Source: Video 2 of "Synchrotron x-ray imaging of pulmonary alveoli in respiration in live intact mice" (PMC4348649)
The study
The authors use tracking X-ray microscopy with synchrotron X-rays (15 keV) to image alveoli through the closed chest of live, anaesthetised, ventilated mice (8-week-old male BALB/c nude; 100 breaths/min, tidal volume 160 µl), and to measure alveolar size and inflation.

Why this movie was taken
Alveoli are normally measured in 2-D projections, so microtomography was done to compare these with 3-D measurements. The region is the right lower lung base. There is no stain or fluorescent marker: grey levels come from X-ray transmission, with tissue-air boundaries enhanced by refraction, and each image is a projection through everything in the beam. The mouse turns through 180°, and each image is taken at the end of expiration, so successive frames are different viewing angles rather than a continuous breathing sequence. Single panel, greyscale. Exposure 20 ms per image; 590 nm/pixel at acquisition, but this copy is reduced in size and has no scale bar or clock. The angle step is not stated.

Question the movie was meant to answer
How does the lung base look from successive angles at a fixed point of the breathing cycle, and how steady are the views for 3-D reconstruction?

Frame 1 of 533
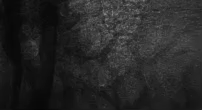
The base of the right lung is resting at end-expiration, with its airspaces still holding gas, as the speckled texture across the middle and upper field shows. Each speckle arises where X-rays refract at the air-tissue surfaces of many overlapping alveoli, so a single grain need not be one alveolus. In the mouse, alveoli are thin-walled sacs, tens of micrometres across, clustered around alveolar ducts and wrapped in capillaries. Elastic fibres and surface tension pull them inward at each expiration, while surfactant lowers that tension and, with the outward pull of neighbouring walls and the chest, keeps them from collapsing. The ventilator repeats this cycle every 0.6 s.

Denser tissue crosses the aerated lung. The two broad, smooth dark bands on one side are probably ribs, and the oblique dark band through the speckle is probably a blood vessel, since an air-filled airway should absorb less. The texture fades toward the lower edge, where the lung probably thins over the diaphragm and liver.

The experiment will turn the mouse and sample this same phase from each angle. It tests whether the lung returns to the same volume and position each breath, as 3-D measurement of alveoli requires; one frame cannot yet show that.

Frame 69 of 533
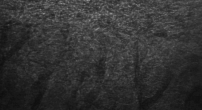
The turning mouse presents the same end-expiratory lung from new directions, so the changes do not show alveoli opening or closing. The probable ribs pass out of view, while other dense bands enter from the opposite side and cross the aerated tissue. One broad band moves about twice as fast as a rounded patch of lung, as expected if the two lie at different distances from the rotation axis. Several of the newer bands are narrow, and some bend or fork, which favours blood vessels, though ribs seen obliquely could account for the broader ones.

Midway, a broad, faint oblique shadow sweeps the other way about three times as fast as that band. It is probably a rib in the chest wall across the axis, much farther from it; the brief dimming it causes need not involve the lung.

The rounded patches outlined by denser tissue have given way to a finer, more even speckle, probably because the beam now crosses more overlapping alveoli. Speckle also reaches nearer the lower edge, so the earlier fading there depended partly on the view. While it was traceable, the rounded patch stayed at nearly the same height, suggesting that the lung base returned to a similar position at successive end-expirations; smaller breath-to-breath shifts cannot be excluded.

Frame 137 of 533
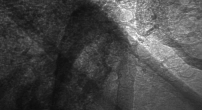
The beam now probably crosses the lung's thin lower margin, where it passes through less overlapping tissue. As the mouse turns, transmission rises on the incoming side, and a few separate rounded outlines replace part of the dense speckle. Some may be single alveoli or small clusters, but without a scale this is a guess. Below the margin, a smoother area lacking the coarse speckle is probably chest wall or upper abdomen containing little air.

A broad, dense arch crosses the field steadily, keeping its shape and almost its height. Its thickness and smooth curve suggest a rib or costal cartilage, though other dense tissue is possible; a vessel this wide is unlikely so far out. A speckled patch within the arch moves with it, whereas a short dense streak barely shifts, perhaps a vessel near the rotation axis.

Late in the interval, straight oblique bands enter from the other side and sweep against the arch about three times as fast, crossing it and now running along its flank. They are probably ribs in the opposite chest wall, far from the axis.

The arch's constant height supports a chest wall returning to nearly the same end-expiratory position, though it says less about the alveoli themselves.

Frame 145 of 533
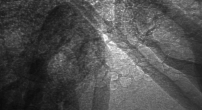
The lung itself is not visibly reinflating: the turning mouse carries structures on opposite sides of the rotation axis past one another. The dense arch moves one way while two parallel oblique bands sweep the other way across it and the aerated lung, about three times as fast. Their parallel course and speed favour ribs in the opposite part of the chest wall, farther from the axis than the arch.

As the rib clears the lung's lower margin, rounded outlines stand out there against smoother, largely airless tissue. They are probably single subpleural alveoli or small clusters, still holding gas at end-expiration and seen with little overlapping lung; brightening here need not mean more air.

The short, probably vascular streak barely shifts in height or position, which places it near the axis; if it lies within the lung, it suggests that deep tissue, as well as chest wall, returns closely after each breath. The wavy dense band below it keeps its height but moves with the arch at a similar rate, so it lies well away from the axis, on the same side as the arch, and is less likely to be a vessel beside the streak.

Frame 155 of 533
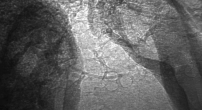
The thin lung margin still holds gas at end-expiration and is now seen in relative isolation. The last of the fast probable ribs leaves early in the interval, moving against the dense arch, and uncovers a highly transmitting wedge where few alveoli overlap. After that, the arch and the wavy band on the wedge's other side travel the same way at similar rates, so the wedge drifts with little further widening. Its brightening reflects less tissue in the beam and need not mean inflation.

Along the wedge's lower border, several rounded airspaces stay recognisable from angle to angle. One keeps nearly the same position, width and roundness, while its neighbour looks flatter. Turning or overlapping walls explain that better than collapse. Their small shift places them near the rotation axis, and their steady height is more direct evidence than the chest wall gave that peripheral airspaces return closely each breath. The larger domed outlines above are probably clusters, ducts or overlapping walls.

The forked streak, probably a vessel, also holds its place. The wavy dense band becomes easier to trace once the rib clears it; because it travels with a steep, broad band beyond it, it is probably chest wall or tissue at the lung's edge.

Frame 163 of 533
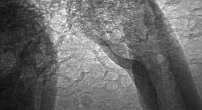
The same peripheral airspaces remain open from one end-expiration to the next: the small cluster at the lower lung margin keeps almost the same place, height and size while heavier structures sweep past. The member that looked flattened becomes round as an overlapping bright line clears, so projection, rather than collapse, explains its earlier shape. Such steadiness supports these being discrete gas-filled alveoli or small clusters near the rotation axis, returning closely after each breath.

The dense arch and the broad bands opposite it keep travelling the same way at similar rates, so the clear wedge shifts across the cluster without much widening. The wavy band travels with them and stays joined in projection to a broad band, as expected of chest wall or lung-edge tissue rather than a vessel near the axis.

Beyond the outermost band, a separate set of rounded outlines comes into view. They are probably other thin, aerated lung uncovered by turning, not newly recruited alveoli.

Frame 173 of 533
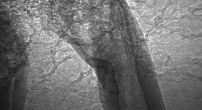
The lung margin stays aerated at end-expiration, but the turning mouse now carries the probable rib over its cluster of peripheral airspaces. The member nearest the rib disappears first, while the others hold nearly the same place and size until their outlines blend with overlapping edges and are covered. That order fits masking by denser tissue rather than alveolar collapse.

The short, probably vascular streak keeps its height and barely shifts while the rib crosses a distance several times the streak's length, again placing it near the rotation axis. Its changing curve probably reflects viewing angle. Closer to the arch, the forked streak is uncovered and its branches can be followed around domed airspaces, which favours a small vessel, though overlapping septa could look similar.

The wavy band still travels with the rib at the same height, supporting chest wall or nearby lung-edge tissue. Beyond the outermost band, more thin lung emerges, with narrow dense lines that are probably small vessels or alveolar walls seen edge-on.

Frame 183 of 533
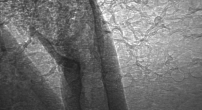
The lung base remains aerated at end-expiration, and the turning mouse uncovers more of its thin edge as the probable rib and wavy band travel on together. In their wake, rounded outlines line the lower margin beside smoother, probably airless tissue. They are probably peripheral alveoli or small clusters that were already open, now seen with less overlapping tissue.

Among them, a narrow dense line can be followed through several branches. This favours a small vessel over an alveolar wall seen edge-on, though overlapping septa remain possible.

A short dense streak first lies ahead of the rib, then shows through it, scarcely moving while the rib sweeps across. Such small, steady structures suggest that tissue near the rotation axis, probably lung, returns closely after each breath.

On the opposite side, the dense arch leaves and a smooth oblique band enters against the rib's motion. It is probably chest wall across the axis, although upper abdominal tissue is possible; it narrows the clear wedge without implying loss of air.

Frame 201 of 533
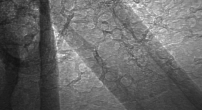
The same peripheral airspaces stay open at each end-expiration while the turning mouse carries chest-wall tissue past them from both sides. One rounded airspace beside the probable rib, and a neighbour uncovered as that rib moves on, keep nearly the same place and size even with the oblique band lying over them. Their outlines show through denser tissue because it adds absorption without erasing refraction at the air-tissue surface. They remain good candidates for single alveoli or small clusters near the rotation axis.

The oblique band emerges behind the rib and crosses about twice as fast in the opposite direction, at a steady rate. Its even width and straight edges now favour a rib over abdominal tissue. A second parallel band follows, perhaps another rib or an edge of intercostal tissue.

The forked, probably vascular line barely moves as the band covers it. Behind the trailing band, a scalloped lung margin and a thin branching line, probably a small vessel, are uncovered by rotation; the brighter wedge there need not contain more air.

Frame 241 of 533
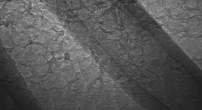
The lung base stays open at end-expiration, and turning briefly gives its clearest view as the probable ribs leave on opposite sides. Rounded and polygonal airspaces share dense borders up to the scalloped lung margin. Many are probably alveoli or small clusters, but projection can stack outlines from different depths into one apparent network.

The oblique bands then present are probably not the earlier ones. The first pair left quickly in one direction, whereas a similar pair enters from that same side and crosses the other way. That fits ribs in the opposite chest wall rather than rapid reversal. A further band has appeared at the other edge.

Through both passages the forked, probably vascular line and a small dense-walled ring, perhaps a vessel end-on or a small airspace, hold nearly the same place and height. The lung margin also keeps its height, strengthening the case that peripheral lung returns closely each breath. Dimming beneath the ribs adds absorption; it does not show deflation.

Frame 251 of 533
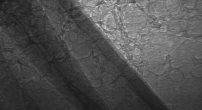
The lung base keeps the same airspaces open at successive end-expirations while the turning mouse swings probable ribs across it from both sides. The two sets travel in opposite directions at similar, steady rates, so they probably lie on opposite sides of the rotation axis. They close the clear window between them and then overlap, and this doubled tissue darkens the lung beneath without implying deflation.

Behind the trailing rib, the reverse happens. A rounded airspace and a paired vertical line, perhaps a small vessel or airway wall, pass from shadow into clear view with little change in place, size or outline. A rounded airspace at the lung margin and the dense-walled ring likewise stay put as they become shaded. Such constancy under opposite changes in transmission supports a closely repeated end-expiratory position and volume locally, although small differences could escape notice.

More scalloped margin and a forked, probably vascular structure emerge beyond, uncovered rather than newly recruited.

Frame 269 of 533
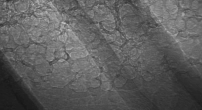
The lung base stays aerated at end-expiration, and turning separates the overlapping tissue that had shaded it. The two sets of probable ribs cross early in the interval, then part at similar, steady rates. This supports their lying on opposite sides of the rotation axis. Between them emerges a mosaic of rounded and polygonal airspaces down to a scalloped margin at nearly the same height. They are probably alveoli and small clusters that were open beneath the shadow, not newly recruited ones.

The earlier "dense-walled ring" is better read as a curved, branching line: as the rib clears, its hook joins a straighter limb that winds between airspaces. A small vessel is now more likely than an airspace, though stacked septa could look similar. The hook barely moves, whereas a round airspace above it is recognisable through the rib crossing and then blends into neighbouring outlines, probably through projection.

The paired vertical line stays in place under the opposite rib and now appears longer and forked, which favours a small vessel over an airway wall.

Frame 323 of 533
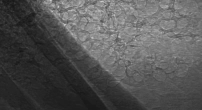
The lung base stays aerated at end-expiration, and turning first opens a wide, almost rib-free view before probable ribs enter from both sides, cross and darken one flank. The shaded airspaces still show faint outlines, so masking explains the darkening better than deflation.

While clear, rounded and polygonal airspaces form a mosaic down to a scalloped margin, which keeps nearly its height through the interval. This again supports close return after each breath.

The forked, probably vascular line near the top curves around a rounded airspace, and its branches open and close with angle, as expected of a vessel running between alveoli in depth. The hook thins and loses its upright limb, leaving a wavy line at the same height; either a vessel turned from the beam, or overlapping septa separated, so the vessel reading is less secure.

A short dense streak is conspicuous only briefly, then fades. A flat septum passing edge-on to the beam would do this; alveolar closure need not be involved.

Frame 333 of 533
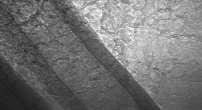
The lung base keeps its airspaces open at end-expiration while turning carries the two sets of probable ribs across and past each other. Their shadows merge early, then part in opposite directions, and a strip of lung emerges between them. The departing rib moves nearly twice as fast as the one advancing across the lung, so it probably lies farther from the rotation axis. Within the strip, rounded airspaces extend down to a scalloped margin; some were faintly visible under the ribs, so this is unmasking rather than recruitment.

A curved dense line in the strip keeps almost its place and height as it clears, probably a small vessel or a septum seen edge-on. The strip stays dimmer than the lung ahead of the rib, and a second parallel band borders it on the far side, so it may be the inside of one broad rib or tissue between two.

Ahead of the rib, a round airspace brightens with little change in size, so less overlying tissue explains it better than inflation. A rounded pair at the margin and a wavy line above also hold their height, again supporting close return each breath.

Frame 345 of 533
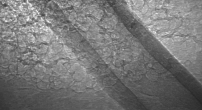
The lung base stays aerated at end-expiration while turning carries the probable rib and its parallel partner steadily across, keeping their spacing, as the opposite rib leaves. The strip between them remains dimmer than the lung on either side. The pair may therefore be the two cortical walls of one rib with marrow between, since intercostal muscle should also dim the lung outside the pair. Two ribs remain possible.

In their wake, rounded airspaces appear down to a scalloped margin at much the same height as before, probably open alveoli or small clusters being unmasked. A bright round airspace ahead of the rib is covered, and a similar-sized outline emerges behind it in nearly the same place. It is probably the same one, which argues against collapse. The wavy, possibly vascular line beyond the rib also barely shifts, so tissue near the rotation axis again seems to return closely after each breath.

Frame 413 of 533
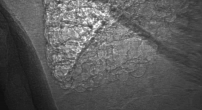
The lung base stays open at end-expiration while turning brings its outer edge into profile. The paired rib leaves on one side as a further probable rib enters from that side, crosses it, and sweeps the other way. This rib shades the emerging edge, then clears it, leaving the speckled lung intact. The edge shifts inward slowly while the scalloped lower margin keeps almost the same height, consistent with rotation and close return each breath rather than deflation.

A sharp oblique line now divides coarse, highly transmitting speckle from a finer mosaic. It is probably the lung's own curved surface turning parallel to the beam: on one side the beam runs lengthwise through the thin lung margin and many alveoli overlap, while on the other it still crosses the margin obliquely. A fissure is less likely, since no partition divides the margin there, and a vessel would not explain the step in texture.

The wavy, probably vascular line holds its height above a large pale outline, perhaps one wide airspace such as a duct or several overlapped alveoli, until a new dense band covers it. Fine parallel striations beside that band suggest chest-wall or diaphragm muscle. Beyond the outer edge, a smooth dense body enters across airless tissue; it may be bone or a soft organ.

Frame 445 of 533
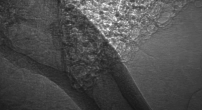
The lung base still holds gas at end-expiration, while turning carries the smooth dense body across it. The body's leading edge travels several times farther than the lung's upright outer edge, whose speckle and rounded outlines persist, dimmed, beneath it. That is masking, not collapse. The lung's lower tip shifts only slightly and stays at nearly the same height, again supporting close return each breath. The body now resolves into two dense bands of different slope with paler tissue and lung mosaic between them, so it is more likely two ribs or costal cartilages than a single bone or a soft organ.

The sharp oblique line shortens and then disappears as more of the thin, curved lung margin turns lengthwise to the beam. The finer mosaic below the line gives way to coarse speckle, and the lower margin now slopes upward, with rounded airspaces, probably subpleural alveoli or small clusters, along it. Smooth airless tissue beyond reflects the new angle, not lost air.

The striated, probably muscular band sweeps the opposite way over the lung, spreads and fades, placing it across the rotation axis from the dense bands.

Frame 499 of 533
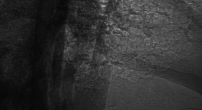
The lung base still holds gas at end-expiration, and turning now shows its thin lower margin nearly end-on, as a tapering wedge with a pointed tip. The tip stays at nearly the same height, drifting only slightly, while dense tissue crosses it. It first brightens as the overlying band passes, then dims as a new body covers it. Rounded airspaces, probably alveoli or small clusters, remain visible in and beside it, which fits unmasking and masking, not inflation then collapse.

Of the two dense bands, one leaves while the other flattens across the lung margin, as separate ribs or costal cartilages would. Lung mosaic shows between and through them.

The new body is an upright, very dense column led by a smoother edge. Its stacked oval openings could mean the spine with paraspinal muscle, or ribs seen steeply with lung between them.

Large, smooth, almost perfect circles sweep the opposite way, some across airless tissue. They lack alveolar walls and move far faster than the lung tip, so they lie well away from it; they are probably gas bubbles outside the lung.

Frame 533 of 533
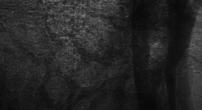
The lung base still holds gas at end-expiration as the half-turn ends. Two dense bars sweep steadily across, hiding the lung ahead of them and uncovering coarsely speckled lung behind. The scalloped margin ahead barely shifts or changes height before it is covered, so masking explains its loss, not collapse. The speckle emerging behind is probably many overlapping alveoli rather than newly recruited ones.

A spine is not the only reading of these bars. The opening between them keeps nearly its height but contains airspace-like grain, so it may be lung seen between ribs or vertebral processes. The large rounded patches in their wake carry fine texture and travel with the bars, as overlapping lung clusters on the same side of the axis would.

A true half-turn should mirror the first view, and it does: the paired bars, the bright patch between them, the speckled lung and its oblique dense band all return reversed and at the same height, with only a sideways offset. Chest wall and lung base have therefore come back to nearly the same end-expiratory position after the whole series of breaths, though bone and deep overlap limit which alveoli can be followed.

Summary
The mouse lung base stayed aerated at end-expiration throughout. Known physiology explains this: elastic recoil and surface tension pull alveoli inward, while surfactant and outward traction from neighbours and chest wall keep them open. The half-turn produced most of the visible change, about a third of a degree per view. At frame 1 the beam crosses deep overlapping lung beside dense, probable bone, so alveoli merge into speckle. By about frames 137–173 the thin lower margin is exposed, and separate rounded airspaces persist while probable ribs pass over them. Through about frames 183–373, ribs in opposite chest walls sweep past each other, masking and uncovering a mosaic of airspaces above a scalloped margin. From about frame 396 this thin tongue of lung turns lengthwise to the beam: its surface appears as a sharp line, its alveoli overlap into coarse speckle, and by about frame 485 it is seen end-on as a wedge. Bone and overlapping lung then return, and frame 533 closely mirrors frame 1. There is no clock, so frame numbers stand for time.

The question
Largely answered. The lung base alternates between dense views, where overlapping alveoli form speckle (frames 1 and 533), and thin views, where rounded airspaces and their borders can be followed (frames 163, 241 and 345). The views are very steady. In the clearer views (about frames 140–500), the lung near the rotation axis departs from pure rotation by about 1% or less of a marginal airspace's width, vertically and sideways; the deep, overlapped views at both ends are less certain. The mirrored ends match in height, apart from a sideways offset expected if the rotation axis is off-centre. Combining all the views gives sharp closed walls and separate airspaces in the lung margin, and even a small artificial jitter blurs them, so end-expiration is repeatable enough for 3-D reconstruction. The images may have been aligned before release, and the movie cannot prove that every alveolus returns to the same size.

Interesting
First, peripheral airspaces differ truly in size, not just by overlap. Combined views show a wedge-shaped tongue of lung with small rounded airspaces along its faces and tip, around lumens several times wider. The wide lumens are probably alveolar ducts, since free-ended septa project into them; in cleared mouse lungs, ducts about four times as wide as subpleural alveoli lie just beneath that layer (PMC7035422). Comparing end-inspiration would show whether ducts or alveoli take up the breath.

Second, dense branching lines run between airspaces (frames 241 and 345). Combined views show walls running through the tongue's thickness, and the wavy line of about frame 287 extends in depth, as a septum seen edge-on would. Others, such as the paired line near frame 285, do not clearly do so and may be small vessels visible without contrast. My confidence in vessels is low to moderate; an intravascular contrast agent or later histology would decide.

Third, the scalloped margin borders smoother, probably airless tissue (frames 241 and 345). In the study's other video, the lung's lower edge slides well down over similar smooth tissue and back while the ribs hardly move. This supports reading it as the pleural recess that the lung edge enters on inspiration, with subpleural alveoli shaping the scallops; whether the same happens at this exact margin remains to be shown.

